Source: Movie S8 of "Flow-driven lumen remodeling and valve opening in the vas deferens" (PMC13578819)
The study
The authors apply phenylephrine (PE), an adrenergic drug that makes smooth muscle contract, to the vas deferens of adult male mice, and use live imaging to study how the duct wall and the sperm-containing fluid inside it behave.

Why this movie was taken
Two-photon imaging could not follow the first seconds after PE because the tissue moved out of the focal plane, so a whole stretch of duct was filmed with high-speed stereomicroscopy at low magnification. Single greyscale panel. The matching figure panel shows Pax2-LynVenus fluorescence intensity, so brightness here is probably that reporter, which labels the plasma membrane of sperm and of epithelial cells in the male reproductive tract. The printed clock runs from -3 s to 5 s; zero is taken to be PE application. No scale bar is visible in the frames supplied. Neither the frames nor the caption says which end of the duct is proximal (epididymal side), nor clearly whether the tissue is in the living animal or isolated.

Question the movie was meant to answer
In the seconds around PE application, does the duct or its luminal content move, and if so when and in which direction?

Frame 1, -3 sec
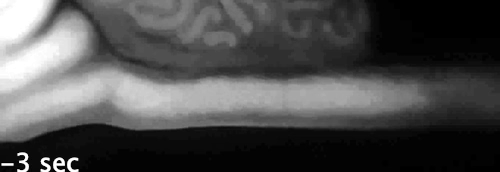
The vas deferens is a storage and delivery duct: a folded epithelium surrounds a lumen of sperm and fluid, and a thick smooth-muscle coat encloses both. In the body, sympathetic nerves release noradrenaline and ATP onto this muscle at emission, and it contracts hard enough to drive sperm toward the urethra. Phenylephrine engages the noradrenaline part, ending at alpha-1 receptors that raise muscle calcium; in isolated mouse vas deferens most of its force comes indirectly, from noradrenaline it displaces from nerve endings (PMC9546997). The experiment asks whether the resulting squeeze moves the wall, the contents or both, and which way.

Three seconds before the drug, the duct appears relaxed, with a long, broad bright core inside a dimmer rim. If the signal is Pax2-LynVenus, the core is probably packed sperm plus labelled epithelium, and the rim mostly unlabelled muscle. The core tapers into a much dimmer stretch, so the sperm column may end there, although depth or illumination could contribute. At its other end the duct bends next to much brighter thick folds, possibly sperm-filled cauda epididymis. The mouse duct has a widely distended lumen near the epididymis that narrows as folds fill it farther along (PMC8024294), which fits the folds being proximal and the taper distal, but this orientation remains an inference. The dim neighbouring organ with winding tubules is not identified. One frame cannot exclude spontaneous contractions, so the remaining pre-drug seconds serve as the baseline.

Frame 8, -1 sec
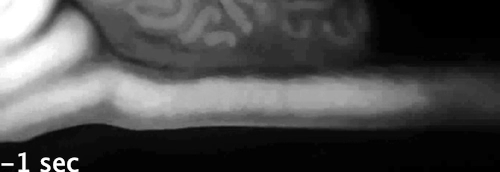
The duct is at rest. Over about the first second, its outer contour, the width of the bright core and the tapered end of that core all stay in place, and the bend beside the brighter folds keeps its angle. The smooth muscle is therefore neither visibly shortening nor narrowing the duct, and the luminal content is not shifting as a column in either direction. This fits a storage state in which the muscle has too little activated myosin to squeeze the lumen, probably because its calcium is low, though calcium is not measured here.

The stillness gives a usable baseline for a fast response to phenylephrine, but it is too short to rule out slow or infrequent spontaneous contractions. Nor does it show that the sperm themselves are immobile: individual cells are not resolved, and local swimming or mixing within a uniformly bright core would not show.

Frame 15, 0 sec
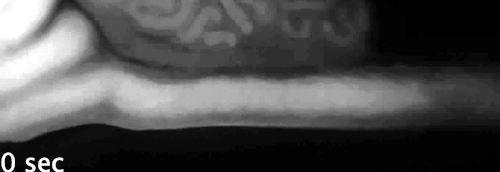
The duct is still at rest, and this is probably still baseline. The printed clock seems to drop fractions, since it left -3 after a single frame and then spent about seven frames per second; the label zero therefore begins nearly one second before the true zero presumed to mark phenylephrine application. The outer contour, the bend beside the bright folds, the width of the core and its tapered end all hold their positions from the previous second, so neither the muscle coat nor the luminal column is moving.

This quiet says nothing yet about how fast the muscle answers the drug. It shows about two seconds without visible spontaneous contraction or disturbance of the dish, so a displacement that starts with the drug would be easier to attribute to its application, whether by muscle force or by the added fluid.

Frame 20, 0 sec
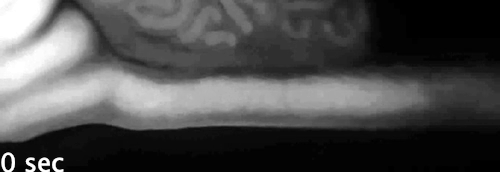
The duct is still at rest. Although the clock label reads zero, the pace of the preceding seconds puts this moment about a fifth of a second before true zero, so phenylephrine has probably not been applied. The outer wall, the bend beside the bright folds and the tapered end of the luminal column all keep their positions, and the core is no narrower. The muscle coat is neither squeezing the lumen nor shortening the duct by an amount visible at this magnification, and the contents are not being displaced toward either end.

The stillness therefore extends the baseline to nearly three seconds and is not evidence of a response lag. Steady resting tone, or sperm movement within the uniformly bright core, would not show here.

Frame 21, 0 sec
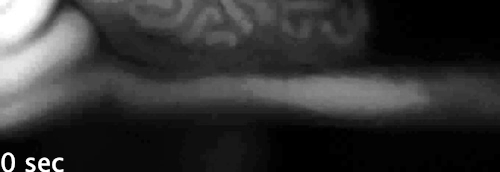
Phenylephrine is probably only now reaching the tissue, and the duct has not clearly contracted yet. This moment falls almost exactly at the clock's true zero. The stretch from the bend to mid-duct dims sharply, but the muscle rim and neighbouring organ dim too, the crisp outer edge of the wall vanishes, and a faint shape appears beside the duct. Loss of sperm alone would not do all this; added fluid or a pipette altering the light would.

The bend keeps its notch and the far tip of the luminal column stays in place, with no bulge to receive displaced contents. The core does look narrower between the bend and the still-bright segment, so an early local squeeze remains possible, but uneven dimming could mimic it. A squeeze should persist or spread once the light recovers.

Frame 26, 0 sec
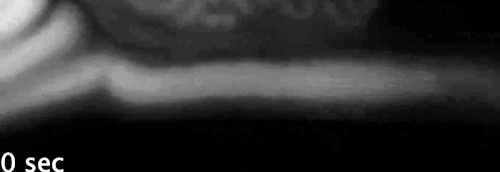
The duct is most likely being disturbed by the arriving drug fluid, with no convincing muscle contraction yet. The luminal core brightens again first beside the bend, then along mid-duct. This could look like sperm streaming away from the bend, but the neighbouring organ's tubules blur and partly reappear at the same time, so a passing optical disturbance is more likely than rapid filling. The far tip reappears smeared and about a third of a core width farther from the bend, while the bend and organ slide slightly the other way. Bending of light at a moving fluid surface would give such a mismatch, although a small forward surge of contents cannot be excluded.

The straight duct, bend and neighbouring organ also shift together by a third to a half of the core's width, toward the organ's side. Fluid pushing the tissue, or refraction, would explain this shared displacement better than shortening of one duct's muscle coat. The crisp outer edge of the wall does not return, as expected if fluid now covers the duct.

The possible local squeeze now looks unlikely: the core is again broad and continuous from the bend to its far end, although a weak contraction could still be hidden.

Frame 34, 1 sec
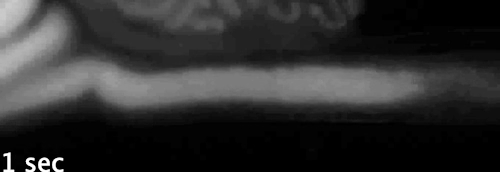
The duct is still being carried along with its surroundings rather than clearly squeezing its contents. The tapered end of the luminal column slides toward the bright folds, which could pass for sperm retreating along the lumen. The bend, the folds and the neighbouring organ's tubules move the same way by about a third of the core's width, however, and the tip goes only a little farther, partly because it was smeared outward before. Most of this shared movement is over by about 1.3 s, and then the tissue settles. Duct and organ also sink back together a little, partly undoing their earlier shift, as expected of tissue relaxing after a push from added fluid. A pull from contracting muscle outside the view is also possible.

The tubules and column tip sharpen again, supporting a passing optical disturbance. Near its tip the core looks blunter and somewhat brighter. Early packing of sperm there could do this, but so could the recovering light. With the bend still open and the core still broad, any alpha-1-driven force is not yet visibly narrowing the lumen.

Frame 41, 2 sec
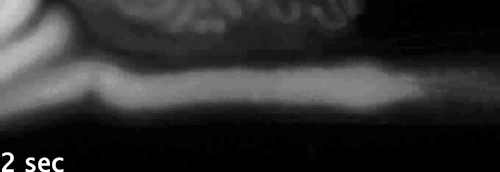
The duct changes shape for the first time near the far end of the luminal column, in a way that fits a local squeeze but does not prove one. Just behind its tip the core narrows from a blunt end to a long taper, while the stretch next to it swells to about a fifth wider than mid-duct. The bend, bright folds and neighbouring tubules barely move, so this is not the earlier passive drift.

The swelling starts near the tip at about 2 s, travels just over one core width toward the bend in three-quarters of a second as the taper lengthens behind it, then slips partly back. Circular muscle near the tip, probably activated through alpha-1 receptors, could be pressing sperm and fluid toward the bend into wall that still yields. If the folds are epididymal, such a push would be retrograde.

The duct's outer outline beside the swelling stays flat, however, so the core widens without the whole duct widening. Either the inner wall alone yields, or a droplet, bubble or ripple in the fresh fluid distorts the view as it passes. The extreme tip stays put, so the whole column has not moved.

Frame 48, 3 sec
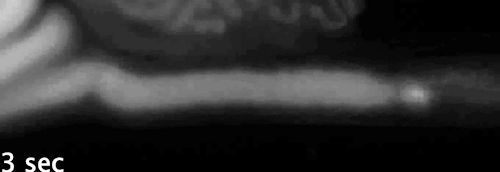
The far end of the luminal column appears to withdraw and nearly split, but a moving optical disturbance now explains this at least as well as a squeeze. The swelling slips toward the tip and collapses, first on the side facing the neighbouring organ. The main column's end then retreats toward the bend by about three-quarters of a core width, leaving a partly dimmed gap and a small bright knot near the old tip. The bend, folds and tubules hardly shift, so the change is local.

A ring of contracting circular muscle could pinch the lumen here, pressing sperm toward the bend and trapping a plug beyond the gap. Two features argue against that alone. Mid-duct and the stretch past the bend do not widen or brighten, so the displaced content is not visibly taken up along the column. The knot first appears as a patch spanning both core and outer wall, and within a third of a second outshines the full-width column, more than a small plug of the same sperm should.

Swelling and knot follow one another along the duct away from the bend, as one droplet, bubble or ripple passing over it would. Shortening or turning of the wall could still contribute.

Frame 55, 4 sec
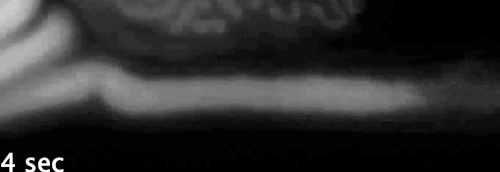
The luminal column recovers its apparent loss: its end moves away from the bend by about two-thirds of a core width, closes the gap and settles as a taper near the old tip, nearly all within half a second. The bend and folds shift far less in the same direction, so whole-duct drift cannot account for it. If a local squeeze caused the retreat, it has eased and let sperm and fluid flow back or the wall re-lengthen; any retrograde push was then transient. If the view was distorted, the column may have hardly moved at all.

The bright knot favours distortion. It breaks up, slides farther from the bend, leaves the luminal axis for the organ-facing edge and fades, and the column looks whole as soon as it has gone. A trapped sperm plug should stay in the lumen; a droplet, bubble or glint on moving fluid need not.

Mid-duct keeps its width, with no sign of a spreading contraction. The straight duct itself now sinks away from the neighbouring organ by about a fifth of the core's width while the organ stays nearly still. This movement of the duct fits early muscle tension or continued settling in the fluid, and the frames cannot separate them.

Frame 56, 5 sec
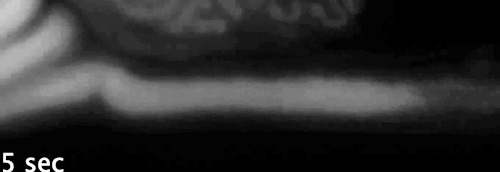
The luminal column keeps its shape, with its tapered end near the old tip, and no second squeeze follows. The duct has not fully settled: the bend still creeps toward the tip and the straight stretch still sinks away from the neighbouring organ, which stays almost still. The shallow waist in mid-duct was already present a second ago and does not travel, so it gives no evidence of a peristaltic wave. Since 1 s the mid-duct core has become gradually and evenly narrower by about 5%. That could be the first general muscle tone, but a change of focus as the duct sinks could also produce it.

Beyond the tip, diffuse haze thins and the dim duct stands out as a narrower band. Settling fluid or focus explains this better than sperm entering or leaving.

Over these five seconds, the column therefore shows a brief apparent displacement toward the bend that reverses, with no visible net delivery away from it. If the alpha-1 response caused this, the muscle's force has probably eased locally; a droplet or ripple in the added fluid remains at least as likely. Later contraction and sperm-scale flow remain untested here.

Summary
The vas deferens stores sperm in a lumen enclosed by thick smooth muscle. Phenylephrine, partly by releasing noradrenaline from nerve endings (PMC9546997), activates alpha-1 receptors and should contract that muscle. The printed clock drops fractions, so the still frames labelled -3 to early 0 are all baseline. At true zero the duct and neighbouring organ dimmed, blurred and shifted together, most likely because fluid arrived; passive drift toward the bright folds ended by about 1.3 s. From 2 s the column narrowed near its far tip and swelled just behind it, inside an unchanged outer outline. At 3 s its end seemed to withdraw toward the bend by three-quarters of a core width, leaving a gap and a bright knot. By about 4.4 s it was back, as the knot slid off the duct's axis and faded. Local circular-muscle contraction could do this, but a droplet, bubble or ripple crossing the duct fits at least as well. By 5 s the straight duct had sunk away from the organ by about a quarter of a core width and mid-duct was about 5% narrower. No travelling contraction was visible.

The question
Partly. Tissue does move: within about 1.3 s of application, duct, folds and neighbouring organ shift together toward the folds' side by a third to a half of a core width, probably passively, though a pull from muscle outside the view is possible. After 3 s the duct alone sinks slowly away from the organ. Movement of content is not established. The column's end appears to go toward the bend between 2 and 4 s and reverses without net displacement, but the light lost at the tip does not reappear along the column. If the bright folds are cauda epididymis, as the wide lumen beside them suggests (PMC8024294), the apparent push was briefly retrograde. The movie cannot separate sperm flow from wall shortening, nor drug action from the added fluid, without a vehicle control.

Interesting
1. The column ends at nearly the same site before and after the drug. Mucosal folds fill and narrow the lumen farther from the epididymis (PMC8024294), and another movie of this study shows a folded distal lumen opening and filling with sperm within tens of seconds of phenylephrine. This end may therefore be where a wide proximal lumen meets a nearly closed one, or the duct may simply leave focus. Low to moderate confidence. Three-dimensional imaging of this segment would test it.

2. The local shape change reverses within about 2.5 s, whereas the study's white-light movies show the duct straightening or shortening from 1 to 2 s and staying so for the rest of the clip. A transient confined to one site is unlike that response, which favours an optical cause or a separate phasic contraction. Low to moderate confidence. Vehicle drops, prazosin and filming under a coverslip would distinguish these.

3. Mid-duct narrows slowly and evenly, while the duct moves away from its neighbour. This could be the start of general muscle tone, or a change of focus. Low confidence. A longer recording with wall diameter, muscle calcium and tracer beads in the lumen would separate them.

